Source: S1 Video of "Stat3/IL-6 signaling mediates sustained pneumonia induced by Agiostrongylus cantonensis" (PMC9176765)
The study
The authors follow where larvae of this parasitic nematode go in the body after mice swallow them, and examine the tissues of infected mice and rats.

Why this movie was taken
It is a check on the labelling method, before larvae are given to mice by mouth for tracing. Third-stage infective larvae (AC L3), obtained from digested Biomphalaria glabrata snails, were washed in saline, incubated for 1 h at room temperature with the green fluorescent dye Nuclear Green LCS1, washed three times and viewed under a fluorescence microscope. Green is the dye; there is no second marker. Single view, larvae outside any host. A printed label reads "AC larvae labelled with green fluorescence". Frame interval and physical scale are not given; a faint mark at lower right appears to be in pixels. The logo at top right and the closing title card come from video-editing software, not the experiment.

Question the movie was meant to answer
How do the larvae take up the dye, and what condition are they in after the labelling treatment?

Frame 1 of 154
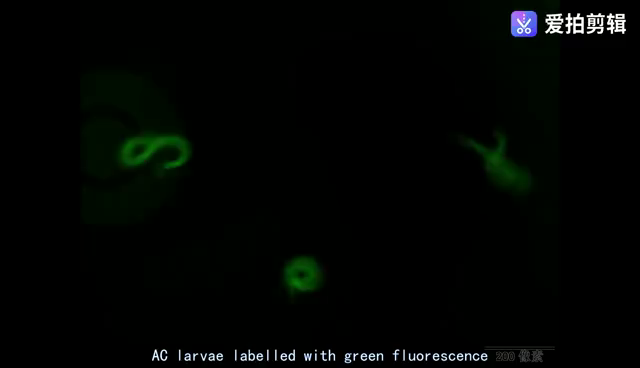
These are infective third-stage larvae of *Angiostrongylus cantonensis*, freed from their snail host. Each is a tube of tissue within a flexible cuticle: longitudinal muscles bend the body against pressurised internal fluid, while nerves alternate contraction between the dorsal and ventral sides. In a mammal, this machinery helps the swallowed larva penetrate the gut wall and migrate. Nuclear Green LCS1 is a cell-permeant dye that fluoresces on binding DNA, so to stain nuclei it must pass the cuticle or enter through openings such as the mouth. The test is whether larvae hold the label and can still move.

All three labelled bodies already carry dye, so uptake itself happened before filming. One larva is bent into a looped S, with signal along its whole visible length; another is wound into a tight ring; the third is a blurred mass with two thin projections, perhaps a folded larva lying out of focus or moving. The continuous glow resolves no individual nuclei, so it cannot separate staining of internal tissue from dye held on the cuticle, or show the route of entry. The bends and coils suggest muscle tone, as in other live nematode larvae, but a fixed posture does not prove viability; changes in body shape would be stronger evidence.

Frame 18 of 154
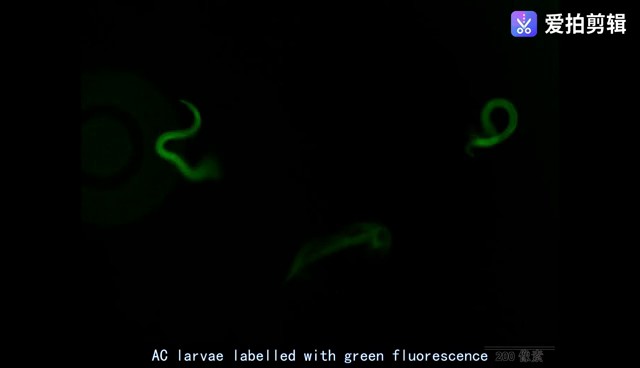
All three larvae are alive and moving vigorously, so their muscles and motor nerves still work after the dye treatment. The tightly ringed larva frees one end first, then opens into an S-wave and begins sweeping fast enough to smear. Its neighbour beside the faint disc passes from a figure-of-eight to a single ring, then unwinds into a zigzag with bends in opposite directions. Reversing bends imply that muscle on opposing sides contracts in turn while the pressurised body springs back; passive drift could not refold each animal differently. The third, the blurred mass earlier, is now clearly a whole larva in a loop, so its shape was a moving or out-of-focus body.

The larvae travel little, probably because thrashing in fluid gives less purchase than pushing through tissue. Label follows each body through every bend, with no visible trail. The sweeping larva looks faintest, mostly from motion blur or defocus. Its neighbour's total glow also drops by about a quarter, but so does the motionless disc's, so the shared part is probably bleaching or falling illumination and not dye leaving the larvae.

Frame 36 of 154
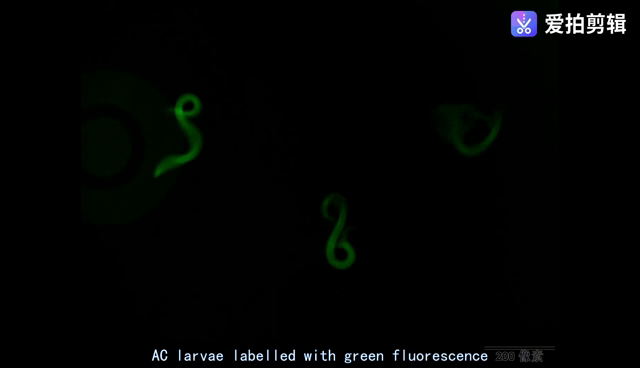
The larvae keep driving their body-wall muscle in organised patterns. In the larva beside the faint disc, successive bends appear to pass along the body: the large curve near its upper end shifts toward the lower end, which straightens, while a new hook forms at the upper tip and tightens into a ring. That fits a travelling wave of alternating contraction. If the upper end is the head, this would be a forward-swimming pattern, but neither end can be identified.

The central larva shows a different extreme: it winds into a compact coil, as if one side were contracting along most of its length, then releases one end and forms an S with opposite curls. The third passes from a loop through a figure-eight to an open, smeared curve, so all three remain active.

The dye stays with the bodies. The brighter coil and crossings probably reflect overlapping translucent body, not fresh uptake; the route of entry is still unresolved.

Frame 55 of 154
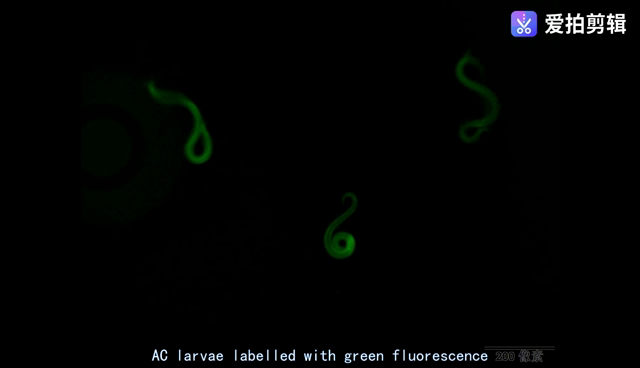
The larvae now differ in activity: two keep thrashing, while the central one settles into a held coil. Its lower half winds from a single ring into about two overlapping turns and then barely changes, while the free end still curls slowly into a tighter hook; from one captured picture to the next it changes only about a quarter as much as its neighbours. Muscle on the inner side of the coil is probably holding sustained contraction while the free end bends independently. The pause's real length is unknown, because eight frames of this interval repeat one picture. It could be a normal rest, since third-stage larvae shed by drowned slugs have been seen coiled and inactive before swimming off vigorously [PMC6483183], or an effect of dye or light; the two active neighbours argue against general paralysis.

The larva beside the faint disc unrolls its upper ring, reverses its mid-body curve and closes a loop at the lower end. That fits the proposed travelling wave, but separate bending of each end remains possible. The third opens into an S.

The held coil dims only slightly, so most of its label is retained. Even with little motion blur no nuclei resolve, leaving its tissue location uncertain.

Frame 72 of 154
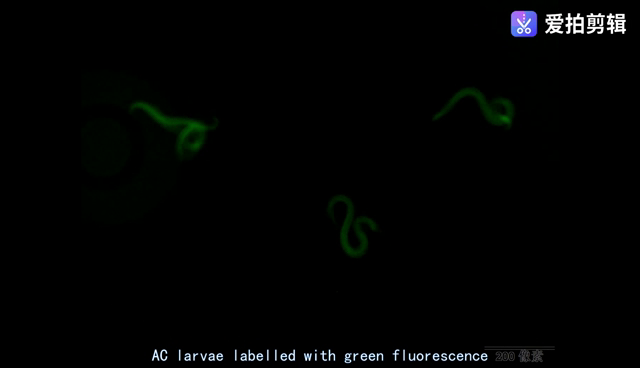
The central larva ends its pause, so its held coil was a reversible posture and not paralysis from dye or light. It keeps the double-turned coil for about the first half of this interval, then has unwound by the next captured picture, taking on an S with several opposing bends. The muscle that held one side short has evidently relaxed, while other stretches now contract on alternate sides. How fast it unwound is uncertain, because that open shape is one picture repeated for eight frames and time may have been skipped.

The brightest glow of the coil halves in that single step as the turns separate, which supports overlap of two body layers, not extra uptake, as the reason the coil looked bright. The uncoiled part still outshines the thin free end, perhaps because the body there is thicker or lies in better focus.

The larva beside the faint disc coils its two ends in turn: the lower loop opens as the upper end rings up, then the upper end opens and the lower one closes again. That fits repeated bending waves, though separate control of each end is still possible. Its lower tip looks fine and pointed, perhaps the tail, which is sharp in this larval stage [PMC3748073], but defocus could thin it. The third larva folds, then stretches into a wave with one end curled.

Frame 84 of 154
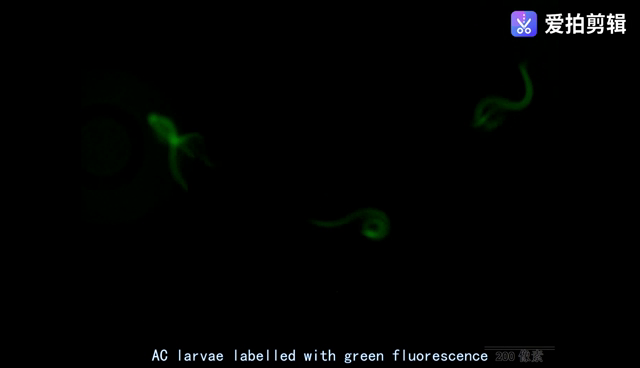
The larvae keep thrashing, and the one beside the faint disc now seems to roll about its long axis as well as bend. It changes from a looped zigzag to a short, bright rod, then shows a narrow loop and gentle S, narrows again and finally folds across itself. Full straightening should make it longer, not this short, so its curves are probably stacked in depth. Nematodes generally bend dorsoventrally, so rolling would turn those curves edge-on. This weakens my travelling-wave reading, since rolling can also make loops seem to open and close.

The rod covers little more than half the area of the looped body, yet its total glow hardly changes, fitting the same dye seen through more tissue rather than new uptake.

The central larva closes one end into a ring, opens it, then coils it again while the other end stretches out. The third opens into an S, and its tight curl shifts to the opposite end. Neuromuscular control therefore remains flexible in all three. All three are dimmer than at the start, but the motionless disc has faded even more, which suggests bleaching or falling illumination more than dye loss.

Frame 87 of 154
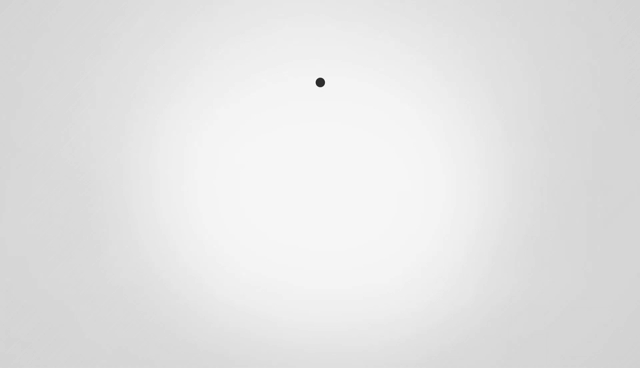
The larvae's record ends here: this pale field with a dark dot is the editing software's closing card, so their disappearance says nothing about dye loss or death. When last seen, all three were still labelled and bent. The central one held one end in a ring with the other stretched out, its neighbour lay folded across itself, and the third combined an open curve with a tight fold.

Across the footage, the larvae stayed labelled while muscles on opposing sides bent them back and forth, and one recovered from a held coil. Labelling therefore left neuromuscular function working, at least in the short term. Their glow fell to roughly half, but the motionless disc dimmed more, so bleaching or weaker illumination is likelier than leakage, which is not excluded. Whether these larvae can still penetrate gut or infect a host is untested here; in other work, stored larvae of this species stayed viable longer than they stayed infective [PMC10090585]. Uptake preceded filming, and no nuclei resolved, so neither the route of entry nor binding to DNA inside cells is shown. Live larvae of this stage autofluoresce under a fluorescein filter [PMC8998099], so without unstained larvae some of the signal may not be dye.

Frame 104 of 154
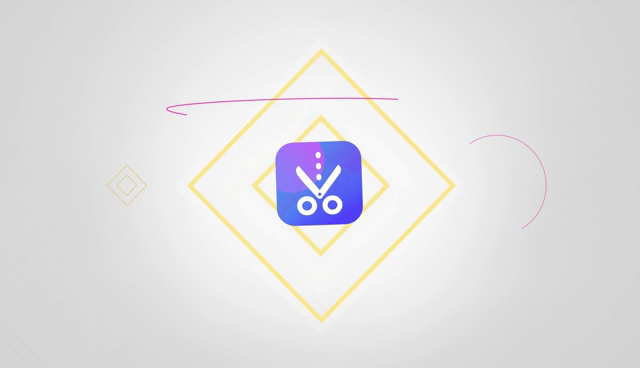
No larva is in view during this interval: the frames show only the editing software's animated logo, so they add no evidence about the larvae's movement, survival or dye. The last biological observation stands: three labelled larvae still bending when the recording stopped.

What remains open is how long that condition lasts. The footage samples one stretch of unknown length after staining, so it cannot show whether the dye later leaks out or whether a delayed toxic effect slows the muscles. Both matter for tracing in mice, because free dye released from a larva could stain host nuclei and be mistaken for a parasite. Filming the same larvae hours later, beside unstained ones, would test this.

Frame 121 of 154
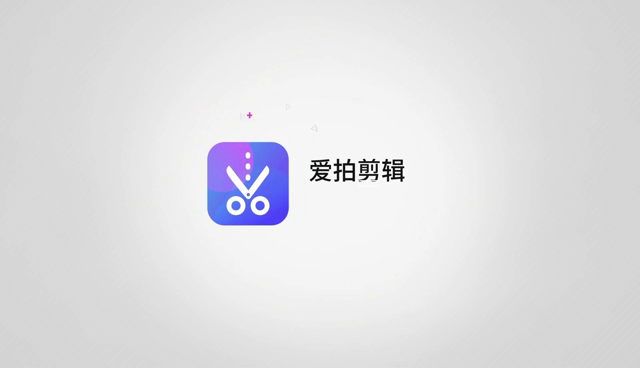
The larvae are still out of view: this interval holds only the video editor's closing card, so nothing new is learned about their muscles, survival or dye.

One earlier conclusion needs a limit. The three larvae bent, coiled and uncoiled after staining, which shows that their nerves and muscles still worked, but not that they worked at full strength. Without unstained larvae filmed the same way and a known frame interval, a modest slowing, or extra thrashing caused by irritation from the dye or light, would go unnoticed.

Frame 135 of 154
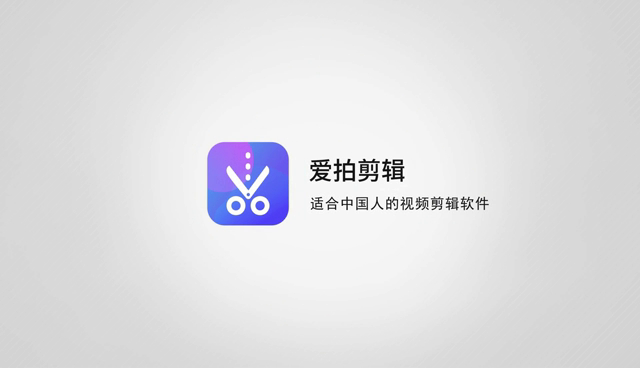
The larvae remain out of view, with only the closing card on screen, so this interval says nothing new about their movement, survival or dye.

The thrashing seen earlier tests nerves and muscles already built, and it leaves later development untested. In rodent hosts, third-stage larvae are known to reach the central nervous system and moult there as they grow, which needs new gene expression and, in tissues such as the developing gonad, cell division. If Nuclear Green does bind larval DNA, it could in principle disturb those processes without stopping a larva from bending now. Growth might also spread a fixed amount of dye through a larger body and weaken the label. Both are guesses. Comparing how many stained and unstained larvae reach the brain and moult would test the first, and following label brightness in recovered larvae the second.

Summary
Infective *A. cantonensis* larvae move by contracting longitudinal muscle on opposing sides of a pressurised body under nerve control; in a mammal this helps drive migration through tissue. Frame interval is unknown and many frames repeat a picture (about 29 distinct pictures in frames 1 to 84), so times are frame numbers and speeds cannot be judged. At frame 1, all three larvae were already stained along their visible lengths, in looped or coiled postures. By frame 18 all had changed shape, and through frame 36 they kept reversing bends, coiling and uncoiling. By frame 40 the central larva had settled into a double-turned coil, held to frame 63 while its free end kept bending and its neighbours stayed active; it was open at frame 64. By frame 84 all three were still bending, and the larva beside the faint disc had probably rolled out of plane. Label stayed with the bodies. Short brightness changes fit overlap, motion blur or defocus, but over the whole record the larvae dimmed to roughly half and the motionless disc to about a third, probably through bleaching or falling illumination. Frames 85 and 86 are blank and the closing card follows.

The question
Partly answered. The larvae took up or bound the dye before filming, so the movie cannot show how. Frame 1 shows signal along each body, but neither a route through cuticle or mouth nor individual nuclei can be resolved. Live third-stage larvae of this species autofluoresce under a fluorescein filter [PMC8998099], so without unstained larvae the dye's share of the signal is unknown. Their short-term condition is clear: frames 1 to 84 show all three alive, with working nerves and muscles, and frames 63 to 64 show release of a held coil. The slow dimming is shared with the motionless disc, so it is not good evidence of dye loss, though some leakage cannot be excluded. Full vigour, infectivity, later development and long-term dye retention are untested. Frames from 85 onward contain no larvae.

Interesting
1. The central larva held much of its body coiled while its free end bent (frames 40 to 63). It may control body regions separately or enter a partial rest state; coiled, inactive larvae of this stage have been seen to emerge into vigorous swimming [PMC6483183]. The posture is clear; the cause is a guess. Long recordings of stained and unstained larvae under dim and bright light would show whether pauses are spontaneous.

2. The larva beside the faint disc became a short, bright rod before spreading out again (frames 74 to 84). Its total glow stayed nearly constant as its outline shrank, so it probably rolled about its long axis, which could help a larva reorient within tissue. I am moderately confident of rolling, but its function is speculative. Fast three-dimensional imaging in fluid and in gel would test both.

3. The larvae glow continuously, brightest along the midline, with no distinct nuclei, bright edges or consistently bright mouth or gut. Dye inside the tissue would look like this, but at this resolution blur could also make dye in the cuticle or a retained moulting sheath look filled. My confidence in either is low. Confocal imaging of immobilised larvae with a second DNA stain, with and without sheaths, would locate it.

